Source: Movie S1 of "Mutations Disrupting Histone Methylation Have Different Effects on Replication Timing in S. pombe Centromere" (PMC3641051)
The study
The authors examine how heterochromatin and RNAi proteins relate to replication timing at the Schizosaccharomyces pombe centromere, using live imaging of tagged proteins and molecular assays in synchronised cells.

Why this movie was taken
It provides a centromere reference for the live imaging of heterochromatin proteins. Asynchronously growing, untreated cells (strain FY4229) express CFP-Cnp1, a centromere-specific histone, and Sad1-DsRed, a spindle pole body marker; duplication of the Sad1 spot is used to mark the beginning of mitosis. In the frames one marker appears cyan and the other magenta; the paper does not state the display colours, but cyan is presumably CFP-Cnp1 and magenta Sad1-DsRed. Cell outlines appear to come from a brightfield image. Single panel; the fluorescence is a maximum-intensity projection of 14 deconvolved z-sections 0.4 µm apart. Cells are on agarose pads at 30°C, with one stack every 3 min; the printed clock runs from 0 to about 1 h 39 min. Scale bar 15 µm.

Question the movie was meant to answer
How are the centromere marker and the spindle pole body marker positioned relative to each other over time, as cells pass through mitosis?

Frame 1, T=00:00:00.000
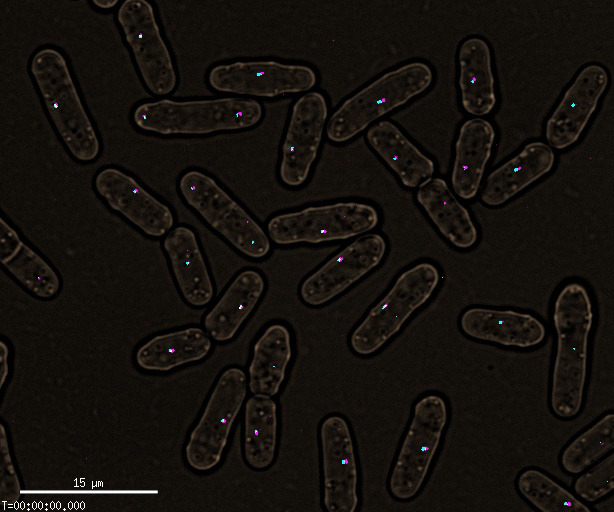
These are fission yeast cells, rods that grow at their tips and divide across the middle. Each nucleus carries three chromosomes, whose centromeres contain the histone H3 variant Cnp1 (CENP-A), the foundation for the kinetochore. From other work, interphase centromeres cluster beneath the spindle pole body (SPB), which Sad1 helps link to them across the nuclear envelope. At mitosis the SPBs separate and build a spindle inside the intact nucleus; the centromeres leave the poles, bi-orient, then travel back to them in anaphase. The movie tests that cycle, using Sad1 duplication as the mitotic clock.

The culture is asynchronous, and most cells are in interphase, probably G2, the longest phase. Their CFP-Cnp1 forms one compact focus touching or overlapping one Sad1 spot, as expected if all three centromeres are gathered at an unseparated SPB, although projection could hide small gaps in depth. Two long cells instead hold Cnp1 foci near opposite ends, so their chromosomes have already segregated in late anaphase or just after; in one, Sad1 is clear at only one end. A septum crosses a cell at the field's edge, and short cells meeting end to end are probably recent sisters. Where only one marker is visible, the partner is probably too dim to detect.

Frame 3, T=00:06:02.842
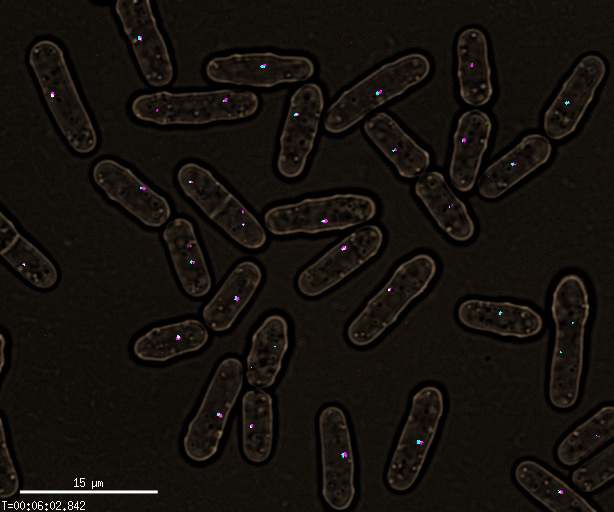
Two late-mitotic cells are finishing nuclear division. In the long septum-free cell, the end clusters first move slightly further apart, to about 11 µm, then fall back to about 7.5 µm by 6 min. This probably means the anaphase B spindle reached full length and disassembled, letting the daughter nuclei return toward the cell centres-to-be. The other has a visible septum, and one Cnp1 focus retreats about 1.4 µm from its tip. Sad1 overlaps this focus at 6 min, as expected if the centromeres sit at the pole, but a second Sad1 spot lies about 1.4 µm away, nearer the septum.

A third, long cell resolves its single Cnp1 focus into two, close together at 3 min and about 3.5 µm apart at 6 min, probably sister centromeres in anaphase. Its Sad1 is too faint to confirm SPB separation.

Most interphase cells keep the markers paired. In one, both shift nearly 3 µm along the cell, mainly within 3 min, as expected if centromeres and SPB are physically linked.

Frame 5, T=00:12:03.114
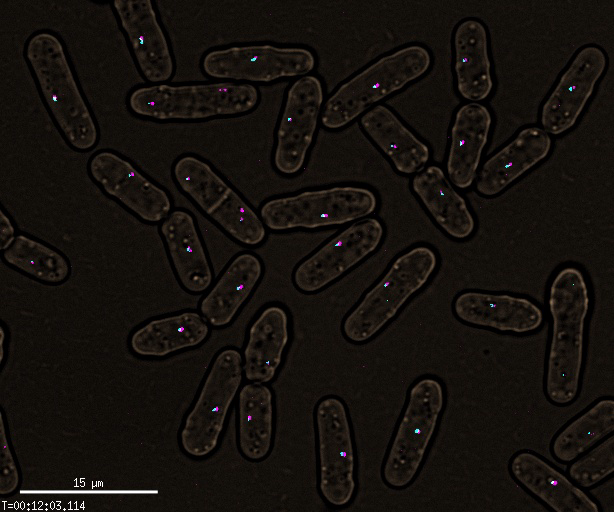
The long cell with two Cnp1 foci is going through anaphase B: its sister centromeres move from about 3.5 µm apart to 6 µm at 9 min and 10 µm at 12 min, when they lie near opposite tips. This roughly 1 µm/min separation is probably driven by sliding and growth of midzone microtubules. Its Sad1 stays too faint to show whether the SPBs lead. In the other late-mitotic cell, the clusters hold near 8 µm, so their retreat has paused.

At the field's edge, two septated sisters abruptly hinge apart between 6 and 9 min, probably as the primary septum is digested and turgor rounds the new ends.

In the centrally septated cell, one daughter's Cnp1 focus keeps its own Sad1 at 9 min while the second Sad1 spot stays 1 to 2 µm away, so that spot is extra and does not show centromere detachment. A short cell also shows extra Sad1 that is no longer clear by 12 min without division; a second spot alone does not prove mitosis. Elsewhere the markers remain paired.

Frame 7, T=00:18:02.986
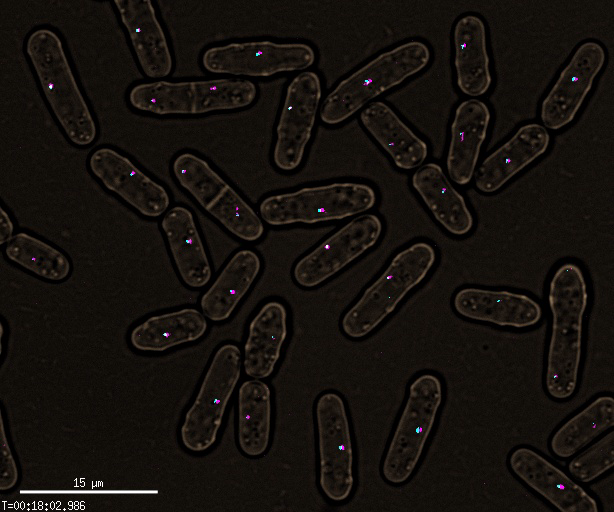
The anaphase cell completes spindle elongation and then appears to relax. Its sister Cnp1 clusters reach about 12.5 µm apart at 15 min, almost at the tips, then fall to about 11.5 µm by 18 min, mainly because one moves inward. This small recoil probably marks the start of spindle disassembly. Sad1 is now detectable beside that cluster, so the centromeres there sit at or near the pole.

The older late-mitotic cell has begun cytokinesis: a septum, faint at 15 min, clearly crosses its middle by 18 min, between centromere clusters whose retreat has resumed and which now lie about 6.5 µm apart. In this cell the chromosomes were well separated before the septum became visible, so closure is unlikely to cut through them.

Two interphase-like cells show stretched or doubled Sad1 at 15 min that becomes compact by 18 min, possibly from nuclear motion during the z-stack rather than SPB separation. Another shows it at 18 min, unresolved so far.

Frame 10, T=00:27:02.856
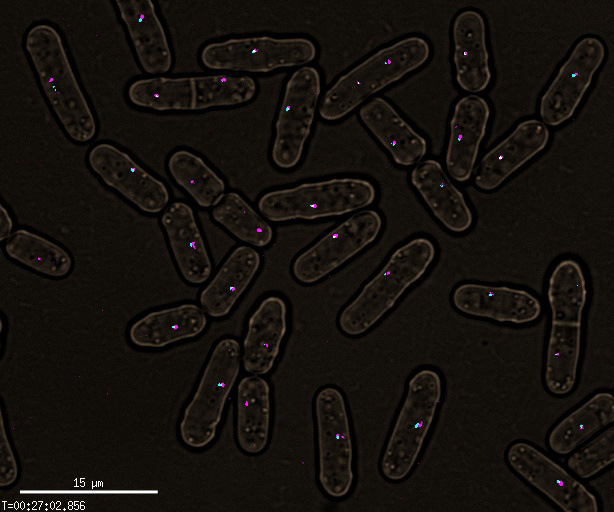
Two interphase cells have entered mitosis. In one, the markers still formed one elongated cluster at 18 min; two Sad1 spots are 1.6 µm apart at 21 min, 2.6 µm at 24 min and 4 µm now. SPB separation is therefore visible directly, probably as the spindle forms and lengthens. Cnp1 becomes hard to detect as the poles part, perhaps because the centromeres spread into weaker foci, and faint signal returns near the poles by 27 min.

The other, a long cell, shows where the centromeres go. At 27 min two Cnp1 specks lie about 0.8 and 1.2 µm from the bright Sad1 spot, in line with a faint second Sad1 spot about 1.6 µm away. The centromeres thus appear to have left the pole and to lie between the two SPBs, probably on a short spindle.

In the earlier anaphase cell, the clusters return from 11.5 to about 8 µm apart, and a septum, faint at 21 min, is clear by 24 min. The retreat continues afterward, so the septum can form while the nuclei are still drawing back.

The centrally septated sisters bend apart by 21 min, probably as the primary septum is digested.

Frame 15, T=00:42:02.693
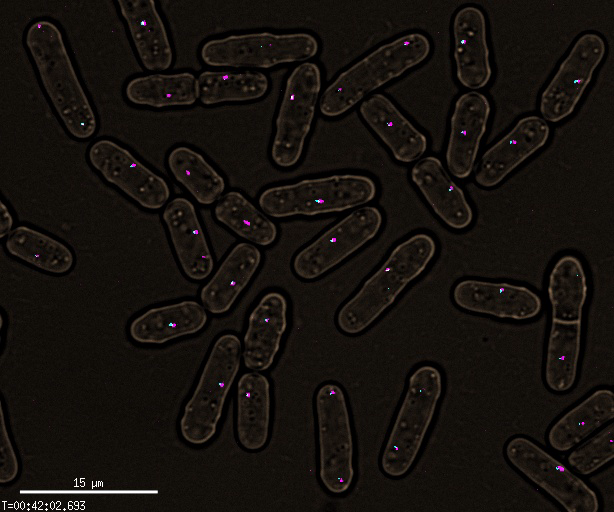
Mitosis now runs through several cells, and three show centromeres between separating poles. One holds a Cnp1 focus between Sad1 spots about 2 µm apart at 30 min. A second has Cnp1 more than 1 µm from the nearer Sad1 at 33 min, between poles about 2.5 µm apart. In a third, at 39 min, two Cnp1 specks 0.5 µm apart lie between faint Sad1 spots 2 µm apart. This fits centromeres released from the SPB and aligned on short spindles, the paired specks possibly being bi-oriented sisters.

In the first, the poles then speed up, 2.9 µm apart at 33 min, 4.3 at 36 and 9.5 at 42, suggesting a switch to anaphase B. The second reaches about 7 µm, with Cnp1 near both ends.

In the cell whose poles had just parted at 21 min, Sad1 moves from 4 to 12 µm apart by 36 min, then falls back to 9 µm with Cnp1 near the poles, probably after spindle disassembly. The long cell with displaced Cnp1 specks has clusters 4.5, 8 and 11.5 µm apart at 36, 39 and 42 min, confirming mitosis.

The sisters septated at 18 min hinge apart by 36 min, whereas the pair septated at 24 min stays joined.

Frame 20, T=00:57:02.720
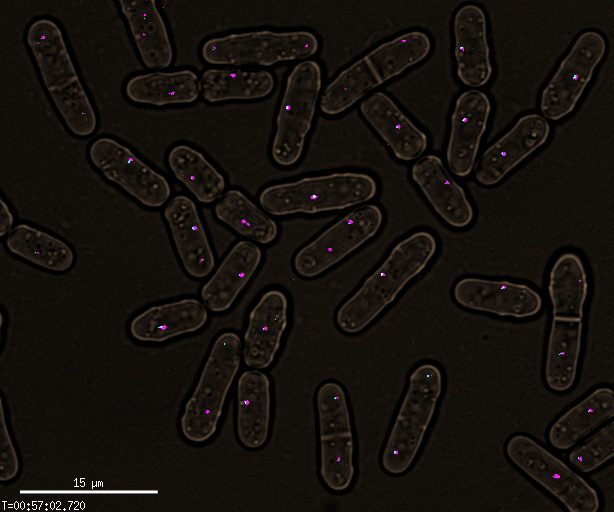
The mitotic wave moves into cytokinesis as new cells enter division. In the cell whose poles had drawn back to 9 µm, a septum is faint at 45 min and clear by 48 min. Two others show septa by 57 min, after their poles retreat from about 11.5 to 9.5 µm and 9.5 to 6.5 µm. A fourth cell's separation peaks near 11 µm at 48 min, then falls to 9 µm.

The cell with paired Cnp1 specks at 39 min runs through anaphase B: its markers are 5.6, 8.6 and 11 µm apart at 48, 51 and 54 min, then recoil to 10 µm. At 45 min Cnp1 lies just inside the Sad1 spot at one end, as if arriving at that pole.

Two interphase cells enter mitosis. In one, Sad1 stretches at 48 min, then splits to about 1.9, 2.5 and 3.7 µm at 51, 54 and 57 min; Cnp1 fades and returns faintly beside one pole at 57 min. In the other, at the field's edge, a clear Cnp1 focus sits midway between Sad1 spots 1.7 µm apart at 54 min, so centromere release is visible again. A longer cell has its markers 7.5 µm apart, probably in anaphase B.

One short cell, the daughter that already carried an extra Sad1 spot, still alternates between compact and double Sad1 without building an elongating spindle.

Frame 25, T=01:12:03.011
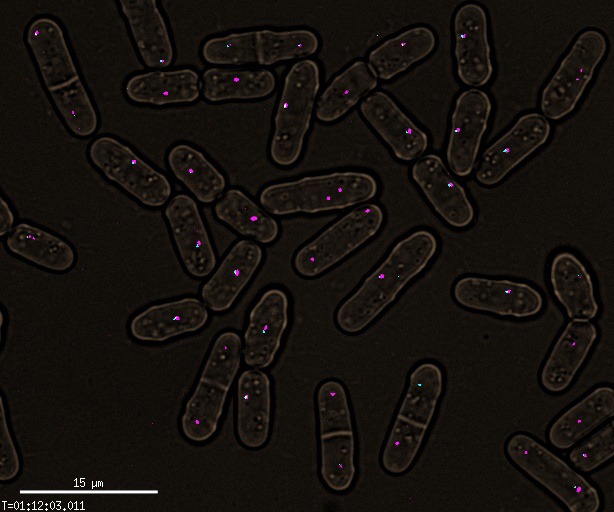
The cell that had just parted its poles now completes anaphase B. Its Sad1 spots move from 3.7 to about 6, 9 and 10 µm apart by 66 min, then fall back to 8 µm by 72 min, probably as the spindle disassembles. Faint Cnp1 lies just inside one pole at 60 and 63 min and near both poles by 66 min, consistent with sister centromeres having reached them.

The long cell just above it enters mitosis: Sad1 stays compact beside Cnp1 at 66 min, then splits to about 1 and 1.5 µm at 69 and 72 min. Cnp1 becomes undetectable as the poles part, although other dividing cells have kept a focus between the poles, so dispersal below detection remains a guess. Another cell's Sad1 is newly double by 72 min, about 1 µm apart, too early to call. A third goes from one cluster to Sad1 spots about 3, 5 and 7 µm apart at 66, 69 and 72 min.

Three late-mitotic cells acquire septa. The long-joined septated pair hinges by 60 min and another septated pair by 66 min, so the delay ended in normal separation. The short cell's Sad1 still flickers without elongating.

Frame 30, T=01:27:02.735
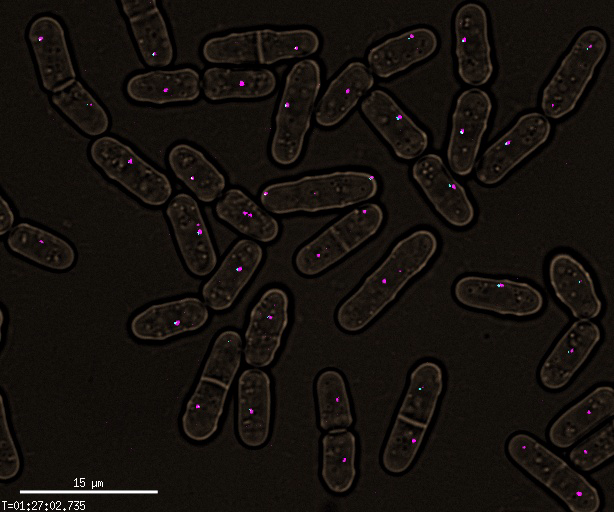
The long cell caught with newly parted poles completes most of its spindle elongation. Its Sad1 spots move from 1.5 µm apart to about 2, 4.5, 7, 10.5 and 12 µm, accelerating to roughly 1 µm/min before slowing near the tips, probably as anaphase B ends. Cnp1, hard to detect earlier, reappears beside both poles by 87 min, consistent with sister centromeres having segregated to them.

The other cell with newly doubled Sad1 was indeed entering mitosis. At 75 min a Cnp1 focus sits midway between Sad1 spots 1.3 µm apart, so its centromeres have left the poles; at 81 and 84 min Cnp1 lies just inside one separating pole, as if trailing it. The poles are about 7.5 µm apart by 87 min.

In the next cell below the long one, the poles draw in from 8 to 7 µm and a septum appears by 81 min. A cell near the field's edge stretches to about 11 µm at 78 min and retreats to about 8 µm as a septum forms, faint at 84 and clear at 87 min. Two septated pairs hinge apart by 81 and 84 min.

In one interphase cell, a faint extra Sad1 spot strays nearly 3 µm and returns, while Cnp1 stays with the brighter spot, so it is not an elongating spindle. A large cell has a faint second Sad1 spot and no visible Cnp1, possibly mitotic entry.

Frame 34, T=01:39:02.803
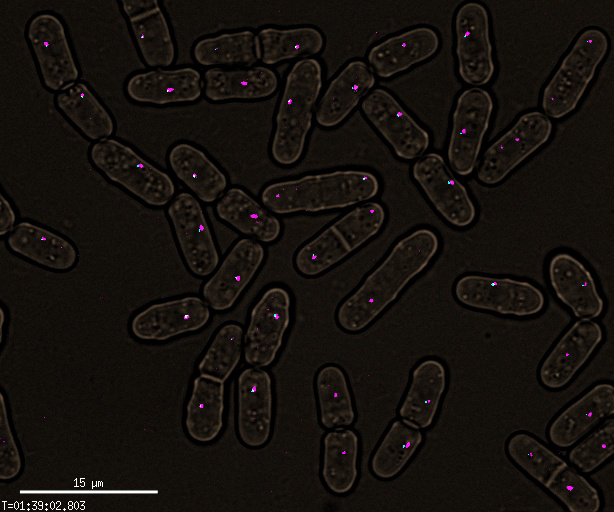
Division runs to its final steps in the earlier cohorts while one more cell starts. The cell whose poles had reached 12 µm relaxes abruptly to about 10 µm by 90 min, then holds, probably because its anaphase B spindle has disassembled. The next divider behaves alike: its poles reach about 9.5 µm at 90 min and fall back to about 8 µm by 93 min. Near the field's edge, a septated cell's poles draw closer, from about 8 to 6 µm, so daughter nuclei keep moving after the septum becomes visible. Three septated pairs hinge apart, by 93, 96 and 99 min.

A formerly paired interphase cell enters mitosis. Two Sad1 spots are about 1 µm apart at 96 min, with Cnp1 on the inner side of one, and 2 µm apart at 99 min without detectable Cnp1.

In the large cell with a faint second Sad1 spot, the bright Sad1 moves about 2.5 µm toward one tip. Its second spot does not persist, Cnp1 lies beside the bright Sad1 at 96 min, and stray single Cnp1 specks like the one 4.5 µm away were present in this cell throughout interphase. Mitosis is therefore not supported. Most other interphase cells where both markers are visible keep them together.

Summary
Fission yeast cluster their Cnp1-marked centromeres at one SPB in interphase, and use separating SPBs to distribute the chromosomes in mitosis. Most cells began with touching Cnp1 and Sad1 spots, which in many stayed together even as they moved along the cell. Successive cells then divided. In three well-followed examples, Sad1 split at 21, 51 and 69–72 min, and the poles reached about 10–12 µm apart some 15 min later. Separation was slow at first, then about 1 µm/min, probably as anaphase B began. In six other cells Cnp1 appeared between the two Sad1 spots while these were only about 1.3–2.8 µm apart, then near both ends or just inside a separating pole. This is consistent with centromeres leaving the SPB, bi-orienting and returning with the segregating sisters. The poles then drew back, for example from 12 to 9 µm by 42 min, probably after spindle disassembly. A septum followed (faint at 45, clear by 48 min in that cell), and septated sisters later hinged apart, several between 93 and 99 min.

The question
The movie answers this in outline. In interphase, Cnp1 lies beside or over a single Sad1 spot (0 and 12 min, most cells). In early mitosis the markers come apart: Cnp1 lies between the two Sad1 spots at 27, 30, 33–36, 39, 54 and 75 min, in one cell each. After segregation, Cnp1 again lies near Sad1 at opposite ends of the cell (42, 66 and 87 min in successive dividers), and the pairing is seen again in many daughters (99 min). The separated state lasts only one or two frames per cell, and in the three best-followed cells Cnp1 is undetectable then, so the moment of release, bi-orientation of individual centromeres and the return to the poles are not resolved. Three-minute sampling, projection and faint markers limit the answer, and an extra Sad1 spot without elongation does not establish mitosis.

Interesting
First, Cnp1 fades as the SPBs part and later recovers. Clustered centromeres may disperse into foci below detection, which the small specks between poles support. Bleaching alone is unlikely: in eight non-dividing cells Cnp1 stays detectable beside Sad1 in about 95% of frames, dimming by only about a fifth. Loss from the chromatin is also unlikely, as fission yeast are known to retain CENP-A during mitosis (PMC9378642). Faster imaging with a brighter Cnp1 tag and a kinetochore marker could test it.

Second, the poles recoil by 2–3 µm after maximal elongation, and can keep approaching after a septum appears (87–99 min). Loss of the spindle may let stretched nuclear membrane relax, or interphase microtubules may recentre the nuclei. The movement is clear, its cause a guess. Imaging tubulin and the nuclear envelope, then depolymerising microtubules after spindle breakdown, would separate these ideas.

Third, some cells show extra Sad1 spots that flicker or stray without elongation; one strayed nearly 3 µm while Cnp1 stayed with the brighter spot. One such cell is a daughter whose extra spot was already present at septation and recurred for some 80 min, which argues against motion during the z-stack as the only cause. The spots could be Sad1 elsewhere in the nuclear envelope. Confidence is low. Faster stacks with a second SPB protein would test this.

